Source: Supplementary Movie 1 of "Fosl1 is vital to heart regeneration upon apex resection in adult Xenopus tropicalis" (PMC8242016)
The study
The authors cut off the ventricle apex (about 14% of the ventricle) in adult Xenopus tropicalis frogs, about 6 months old, follow the heart over the next weeks, and test what the transcription factor Fosl1 does in the response to injury.

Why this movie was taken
It is the uninjured control in a set of four movies; the other three show hearts at 7, 14 and 30 days after resection. This frog had sham surgery: the same operation without removing the apex. The heart was quickly extracted under ice anaesthesia, cleaned of blood clot, placed in culture medium and filmed whole with a Leica M205FA stereo microscope. No fluorescent marker is described for this movie; the colours appear to be those of the tissue under ordinary light. Single view, one heart. Scale bar 1 mm. The authors counted beats per 20 s; no clock is printed, and the frame interval and playback speed are not stated.

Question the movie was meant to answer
Does an extracted heart with an uncut apex contract, how often, and how do its different parts move, including the tip of the ventricle?

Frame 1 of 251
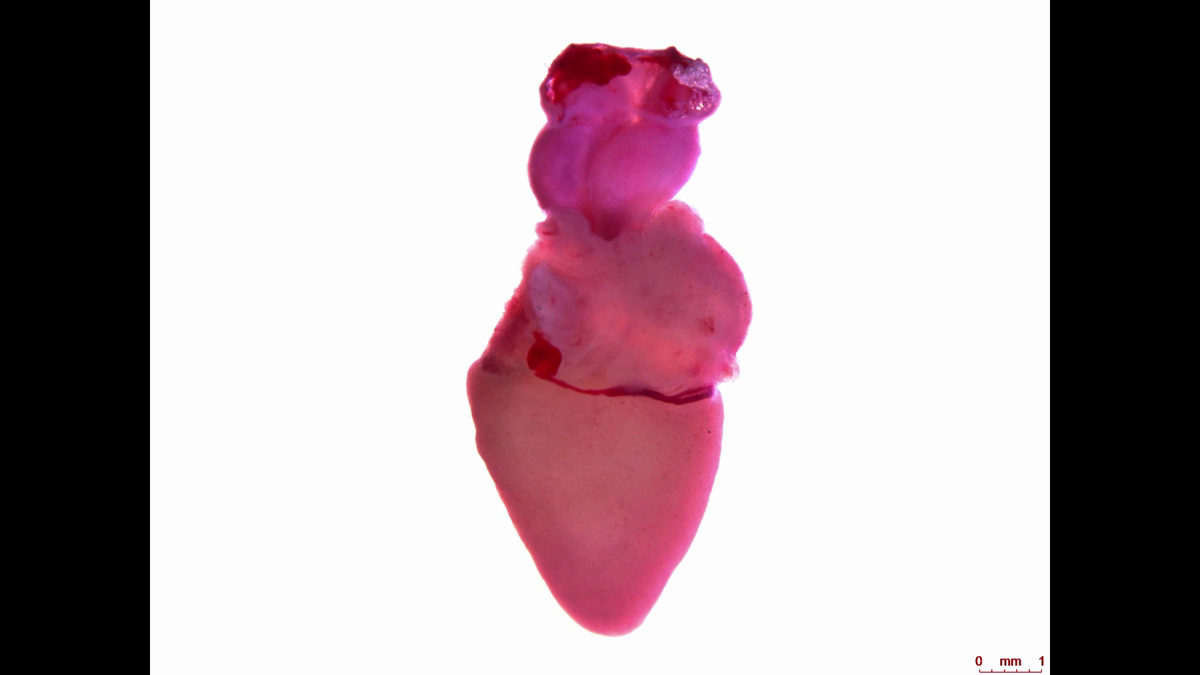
This is a whole frog heart, cut free of nerves and circulation, so any beat must come from its own muscle. In frogs, pacemaker cells of the sinus venosus fire first. The impulse spreads through gap junctions across two thin-walled atria, pauses at the atrioventricular junction, then sweeps the single ventricle and finally the conus arteriosus. Calcium released in each cardiomyocyte drives shortening. The ventricle's spongy, trabeculated wall is nourished largely by blood in its lumen.

Here the ventricle is the smooth cone, about 4 mm long, ending in an intact, rounded apex, the region removed in the injured hearts. The broad, pale chamber above it is probably atrial, and the paired swellings beyond are probably the arterial trunk and its branches, though this view doesn't settle that. Dark red blood remains along the atrioventricular groove and at the cut vessels, while the pale ventricle suggests that little blood is left inside.

The ventricle looks broad and uncreased, which fits relaxation, but one frame cannot fix the phase or show that it is beating. As the sham control, it should show how continuous muscle shortens from base to tip. Lingering cold could slow its pacemaker, and with little filling, its motion would not measure pumping output.

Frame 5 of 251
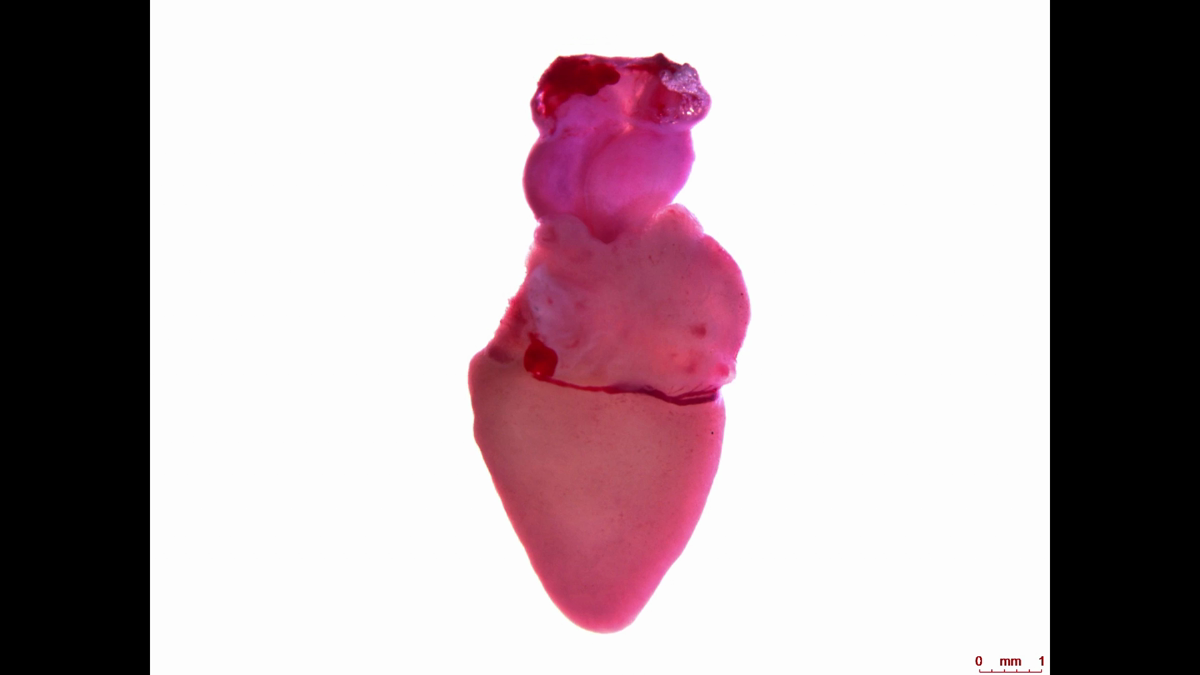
The heart has begun to move, and the pattern best fits the start of atrial contraction. Surface spots on the broad chamber above the groove shift inward and toward the ventricle, its wall looks denser, and the arterial end is drawn about 0.15 mm toward the ventricle and as far sideways. One ventricular shoulder also rises by about 0.1 mm, narrowing the wedge between it and the neighbouring atrial tissue.

The ventricle is not still. Its intact apex swings sideways by about 0.12 mm and lifts slightly, and the distance from groove to tip falls by about 0.08 mm, or 2%. The ventricle does not narrow, so a real systolic squeeze is not evident. Probably the impulse has reached atrial muscle while slow atrioventricular conduction still holds the ventricle back. That would support the chamber's atrial identity. A rocking of the whole ventricle, or early weak shortening at its base, could produce the small change in length, so the next frames must show whether the ventricle follows.

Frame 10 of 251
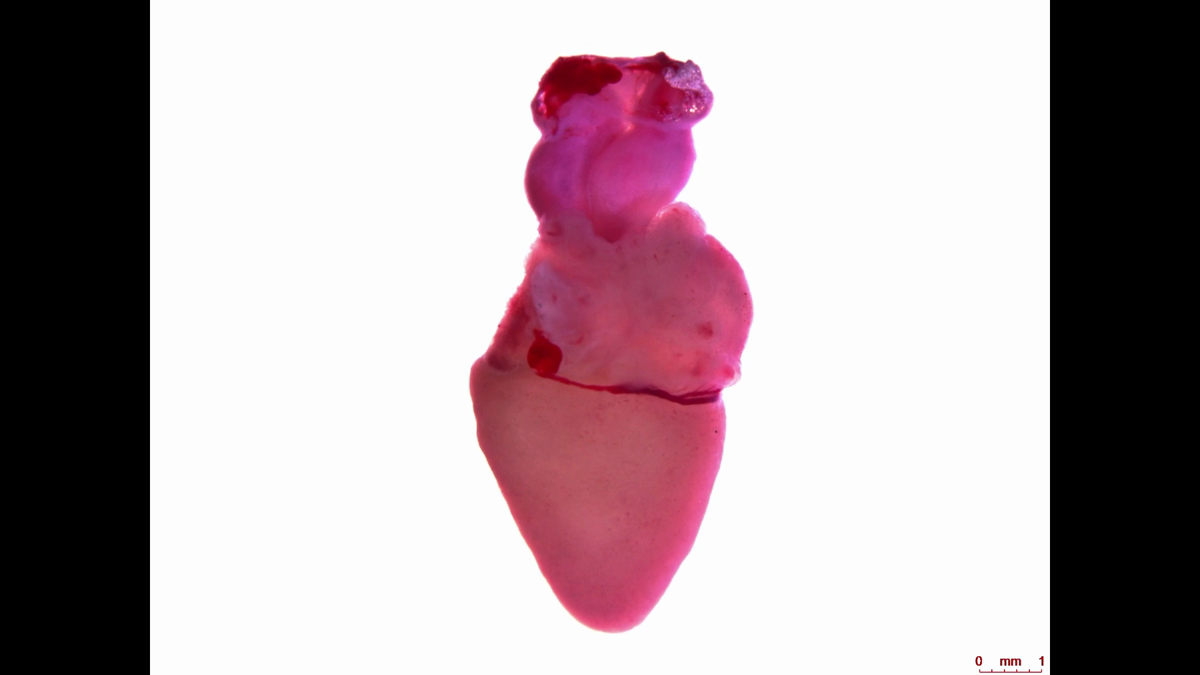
The heart reaches the peak of its contraction and then begins to relax. The arterial end is drawn slightly further, to about 0.17 mm below rest. The broad chamber shortens from both ends, its far margin sinking toward the ventricle while the middle of the groove rises toward it. Rigid tilting of the whole heart explains that poorly, so shortening atrial muscle becomes the better reading. The arterial end then starts back, the wall spots move outward, and the wedge beside the ventricular shoulder reopens, as expected when calcium returns to its stores.

The ventricle rocks as a unit at the peak. The shoulder stands about 0.17 mm above rest and the apex about 0.2 mm to one side, a turn of roughly 4 degrees, and both swing back quickly as the atrial pull eases. The flank away from that shoulder is about 0.1 mm, or 3%, shorter between groove and tip, but the ventricle stays about 4 mm wide. This could be uneven tension in the ventricle's own muscle, or foreshortening as the ventricle tilts. A strong, even ventricular squeeze is not seen.

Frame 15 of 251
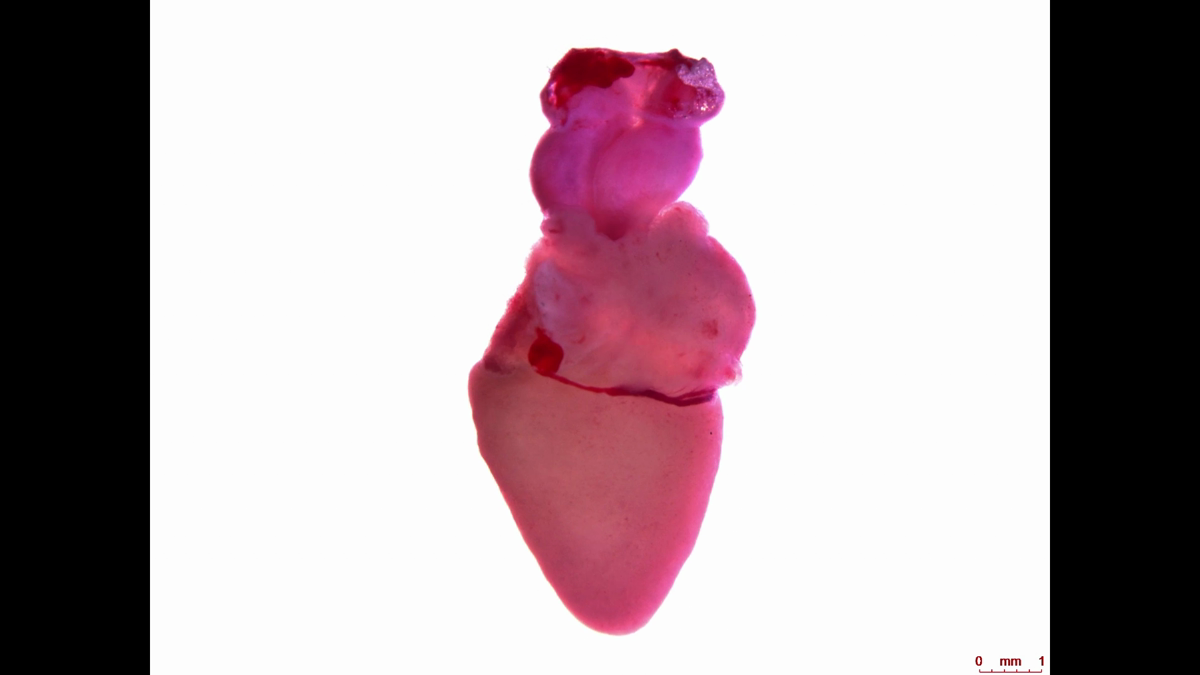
The heart continues to relax, and recovery now reaches the arterial end. The cut vessels swing sideways by about 0.2 mm and rise nearly 0.1 mm away from the ventricle, recovering much of the earlier inward pull. The paired swellings keep nearly the same width and move together with the cut vessels, so they are probably carried along by atrial relaxation and elastic recoil rather than contracting themselves.

The broad chamber's free wall bulges outward slightly, and its lower part looks paler, as expected if relaxing muscle spreads into a thinner sheet. This strengthens the reading of a completed atrial contraction, although tilting could also alter the light passing through it.

The ventricle remains about 4 mm wide, but its rocking reverses. The apex crosses about 0.1 mm past its resting line while the clot-marked side of the groove rises by a few hundredths of a millimetre, so the distance from that side to the tip grows, the opposite of systolic shortening. The other flank is also returning toward its resting length. If the atrial impulse crossed the junction, it has produced no distinct ventricular squeeze yet; slow conduction or block remains possible.

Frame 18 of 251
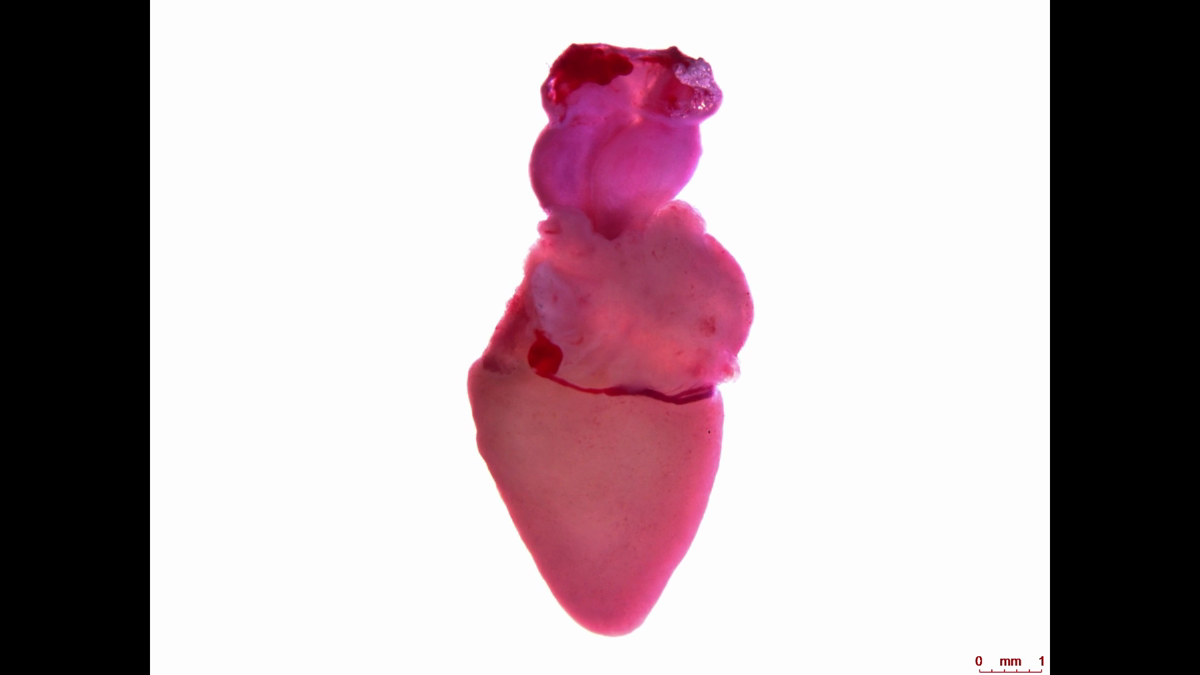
The heart settles into its resting length, and the ventricle shows no systole. The arterial end moves a further 0.05 mm or so from the groove and the intact apex sits marginally lower, so the whole organ lengthens by about 1%. Muscle shortening would do the opposite. Most likely the last cross-bridges in the atrial wall are detaching as calcium is cleared, while elastic connective tissue springs back. The broad chamber's free wall edges slightly inward rather than bulging further, as a nearly empty sac might when stretched lengthwise, though a small tilt would look the same.

The apex swings back by about 0.07 mm to its resting line, and the end of the groove opposite the clot returns about 0.06 mm toward the atria. The ventricle keeps its width through its base and middle, which suggests that the rocking is simply ending.

The first beat is now complete, and the film records it in only about seven distinct images, each held for two or three frames. That is enough to show a large ventricular squeeze, but a short atrioventricular delay would not be resolved.

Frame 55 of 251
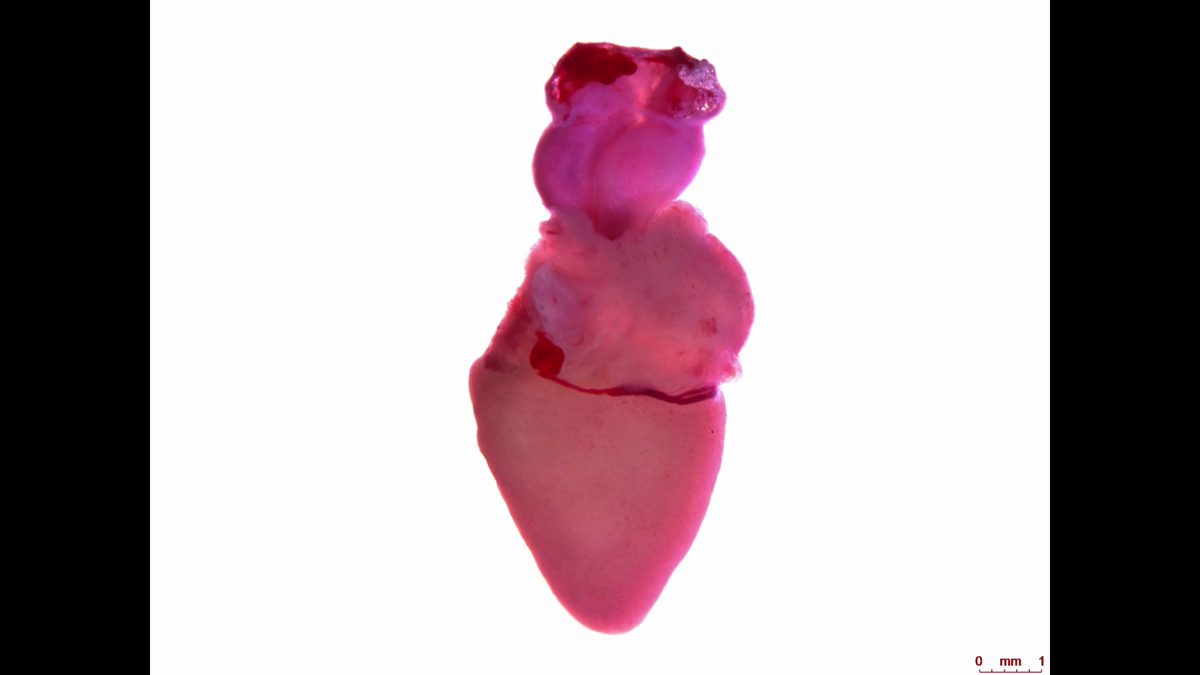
The heart is beating rhythmically, driven by its own pacemaker, and returns to nearly the same resting state each time. After a quiet diastole, the arterial end is drawn toward the ventricle in a quick step while the broad chamber's wall looks denser. Both then recover more gradually. The first beat showed the same sequence about 35 frames earlier, with one beat between, so each beat lasts about 18 frames, although without a frame interval this gives no beat rate. Fast shortening and slower release fit rapid calcium release and slower reuptake, and the recurrence strengthens the atrial reading.

The ventricle still shows no strong, even squeeze. Its apex swings sideways by roughly 0.2 mm after the atrial pull begins and returns before the arterial end has fully recovered, while its width stays near 4 mm. The flank away from the clot shortens by about 0.1 mm, or 3%, in each beat and then lengthens again. This beat-locked change could be weak, uneven ventricular contraction or foreshortening as the ventricle is tugged. No separate squeeze follows later in the beat, so my suggestion that ventricular activation was merely still to come now looks unlikely. At matching rest phases, ventricular length and width are essentially unchanged, with no sign of progressive dilation or contracture.

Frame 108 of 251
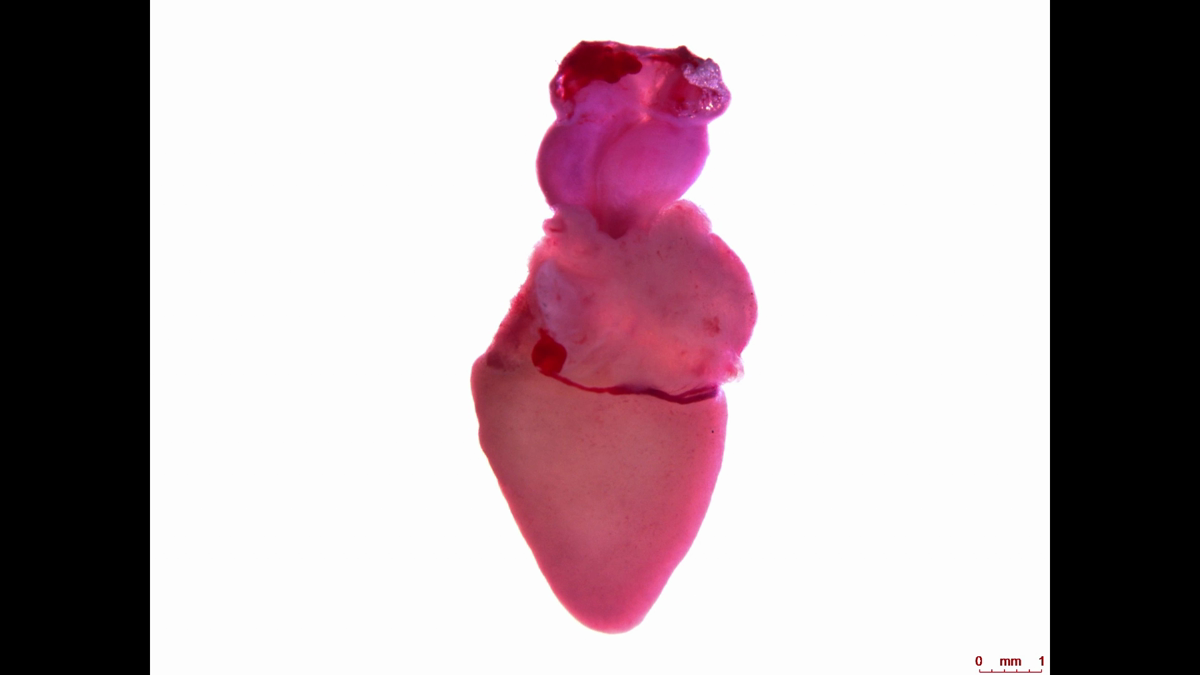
The heart is keeping its own steady rhythm and returns to almost the same resting shape. Another sampled beat fits the period of about 18 frames, so roughly three beats have passed. Pacemaker cells, normally those of the sinus venosus, probably still set this pace without nerves, reaching threshold through inward currents and calcium cycling.

During the beat, the arterial end is pulled nearly 0.2 mm toward the ventricle and the wedge beside the ventricular shoulder narrows quickly. Recovery takes nearly twice as long, which again suggests atrial contraction and relaxation. Back at rest, the ventricle is still about 4 mm wide with an almost unchanged length, arguing against swelling or contracture over this stretch. The arterial end has leaned sideways by about 0.1 mm since the last rest, probably because the unsupported heart is settling.

The apex swings sideways and lifts by only about 0.06 mm while the ventricle keeps its width; one flank shortens by about 0.1 mm with the pull and then recovers. A strong squeeze is missing from both odd- and even-numbered beats, making simple 2:1 atrioventricular block less likely. Complete block, very weak ventricular contraction or passive tugging remain possible.

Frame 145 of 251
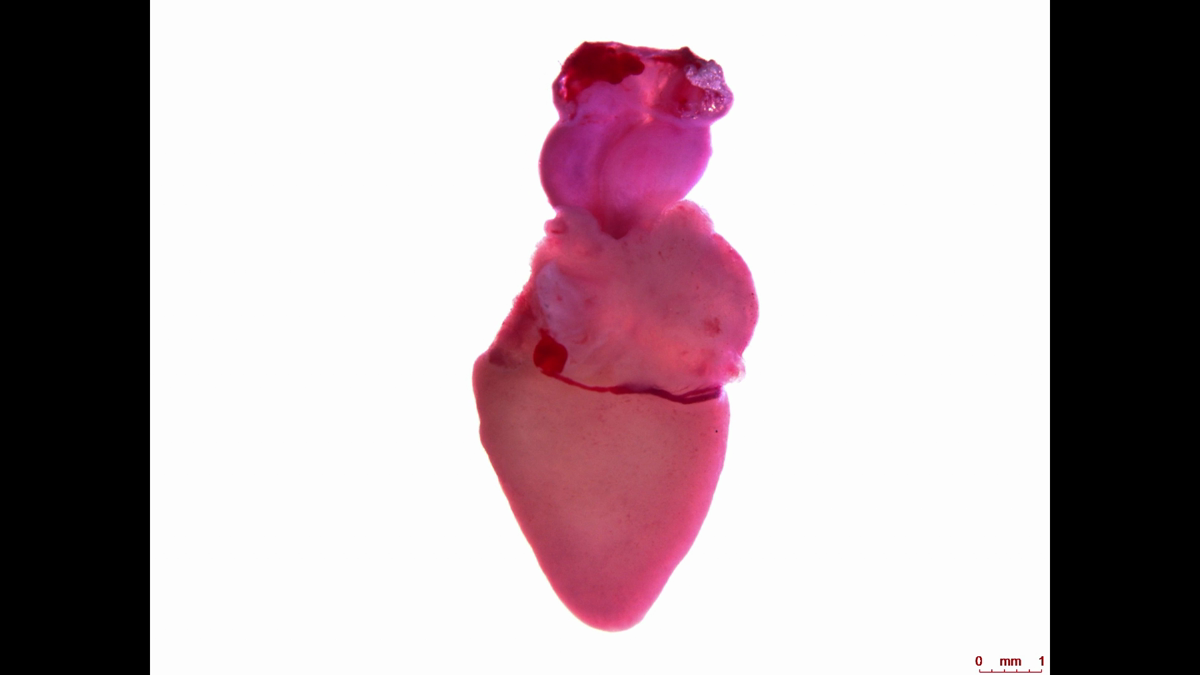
The pacemaker is holding a steady rhythm, and two more beats leave the resting heart essentially unchanged in length, width and shape. The beat sampled here begins about seven cycles after the first and still fits a period near 18 frames, so any rate drift, such as from rewarming, is too small to see.

Within this beat, the arterial end drops nearly 0.2 mm toward the ventricle in one quick step. The broad chamber darkens as its muscle probably shortens and thickens, and both then recover more slowly.

The ventricle rocks on its base: the shoulder on the clot side rises about 0.15 mm and the apex swings sideways by nearly 0.2 mm. The two move together and return together, as parts of one tilting body would, while the arterial end is still displaced. The apex then crosses about 0.1 mm past rest as the clot-marked end of the groove reaches its highest point. Uneven tugging by the atria could explain this, and weak ventricular tension could contribute, because the opposite flank also shortens by about 3%. With no distinct squeeze, the movie still can't settle whether the impulse crosses the atrioventricular junction.

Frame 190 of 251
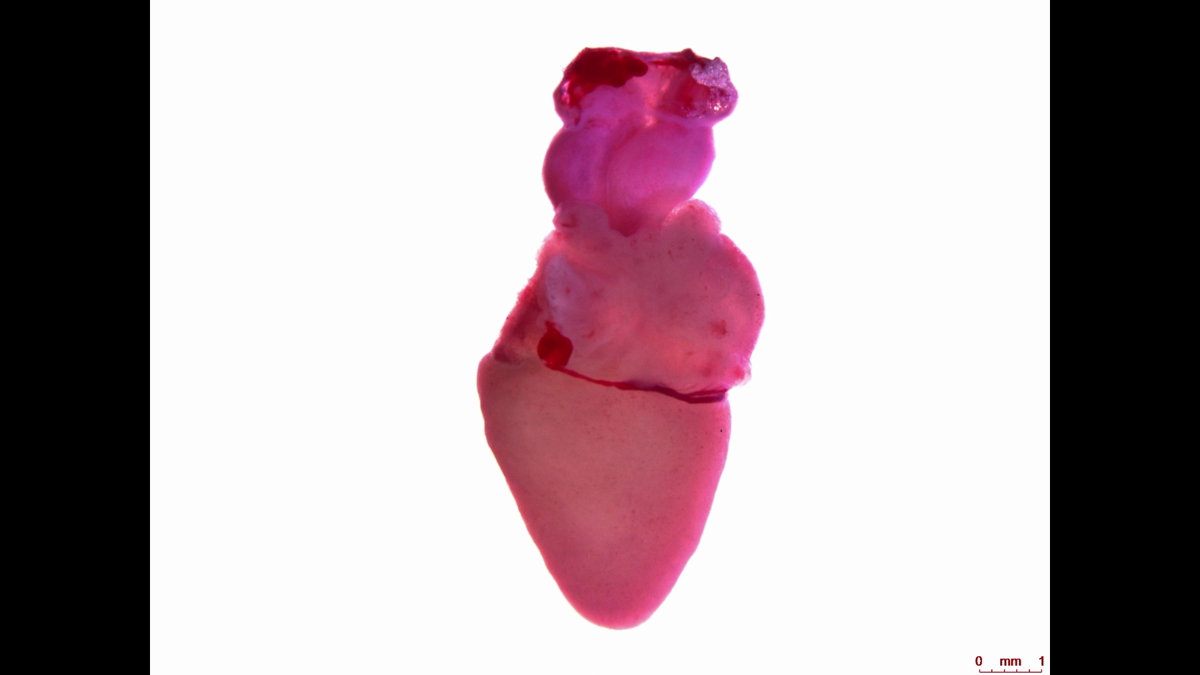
The heart keeps the same pacemaker rhythm, and its resting state has not visibly changed. The latest beat begins about ten cycles after the first, still fitting a period near 18 frames. Just before it, arterial end, groove and apex lie almost where they did at the last rest, so contracture, swelling or fatigue is not apparent.

Within this beat, the arterial end steps down toward the ventricle as the broad chamber darkens and the apex swings sideways by about 0.2 mm. The apex soon returns and crosses its resting line, while the clot-marked side of the groove rises about 0.1 mm and stays raised into early recovery. The other end of the groove moves the opposite way, about 0.05 mm toward the apex, so the base itself rocks.

The ventricle does not narrow. On the clot side, groove and tip first draw about 0.09 mm closer, then move apart to slightly beyond their resting distance; on the other side they draw about 0.13 mm closer and recover more slowly. Shortening that reverses on one flank while it persists on the other is not an even systole. Atrial muscle activated region by region could tug and tilt the base this way, though weak, uneven ventricular contraction remains possible, and atrioventricular conduction is still unresolved.

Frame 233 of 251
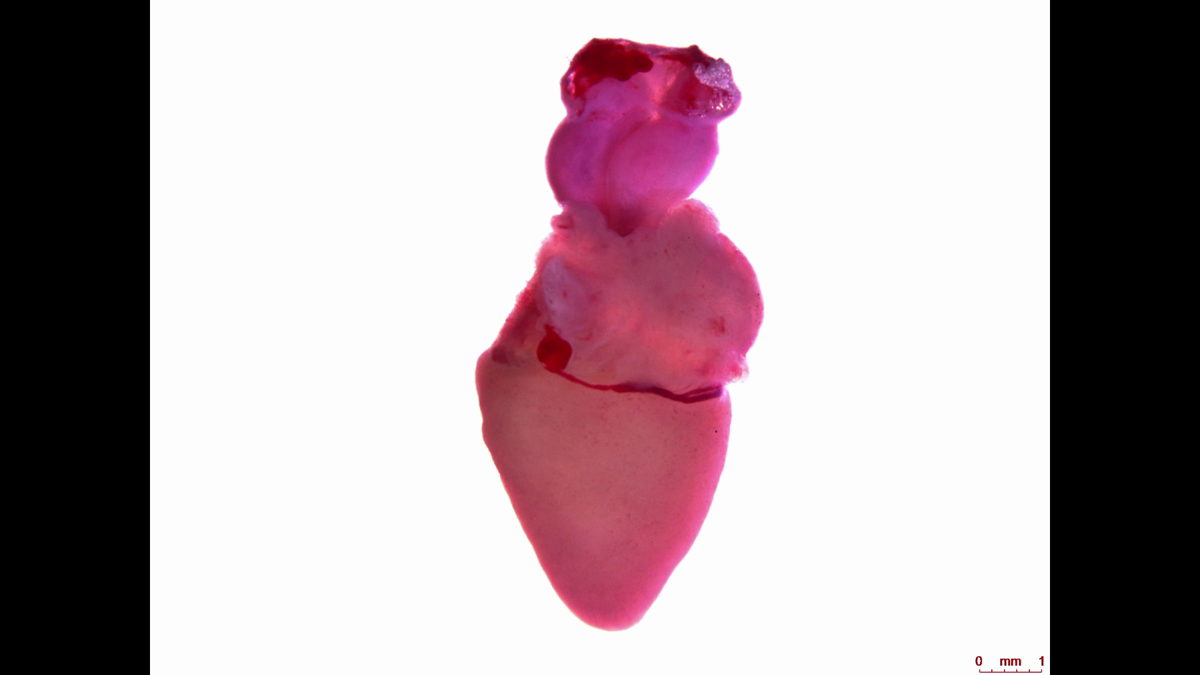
The heart keeps its pacemaker rhythm to this late stage, with no visible fatigue. The latest beat begins about twelve cycles after the first, still fitting a period near 18 frames. Between successive rests, the arterial end, groove and apex return to almost the same places, so the difference from the last note is mainly beat phase.

Within this beat, the arterial end drops about 0.15 mm in two downward stages, and the broad chamber's lower wall darkens, then pales as its muscle probably relaxes. The apex swings about 0.16 mm one way, then back about 0.1 mm past its resting line as the clot-marked side of the groove rises about 0.1 mm.

That reversed swing comes as the arterial end recovers, when delayed ventricular tension could act. At that moment, though, both sides of the ventricle are lengthening, from groove to tip, after a brief shortening of up to 3% during the pull, and the width stays about 4 mm. Lengthening favours rocking driven by uneven atrial release over a late ventricular squeeze. The uncut tip moves each beat, but active contraction there remains unproven.

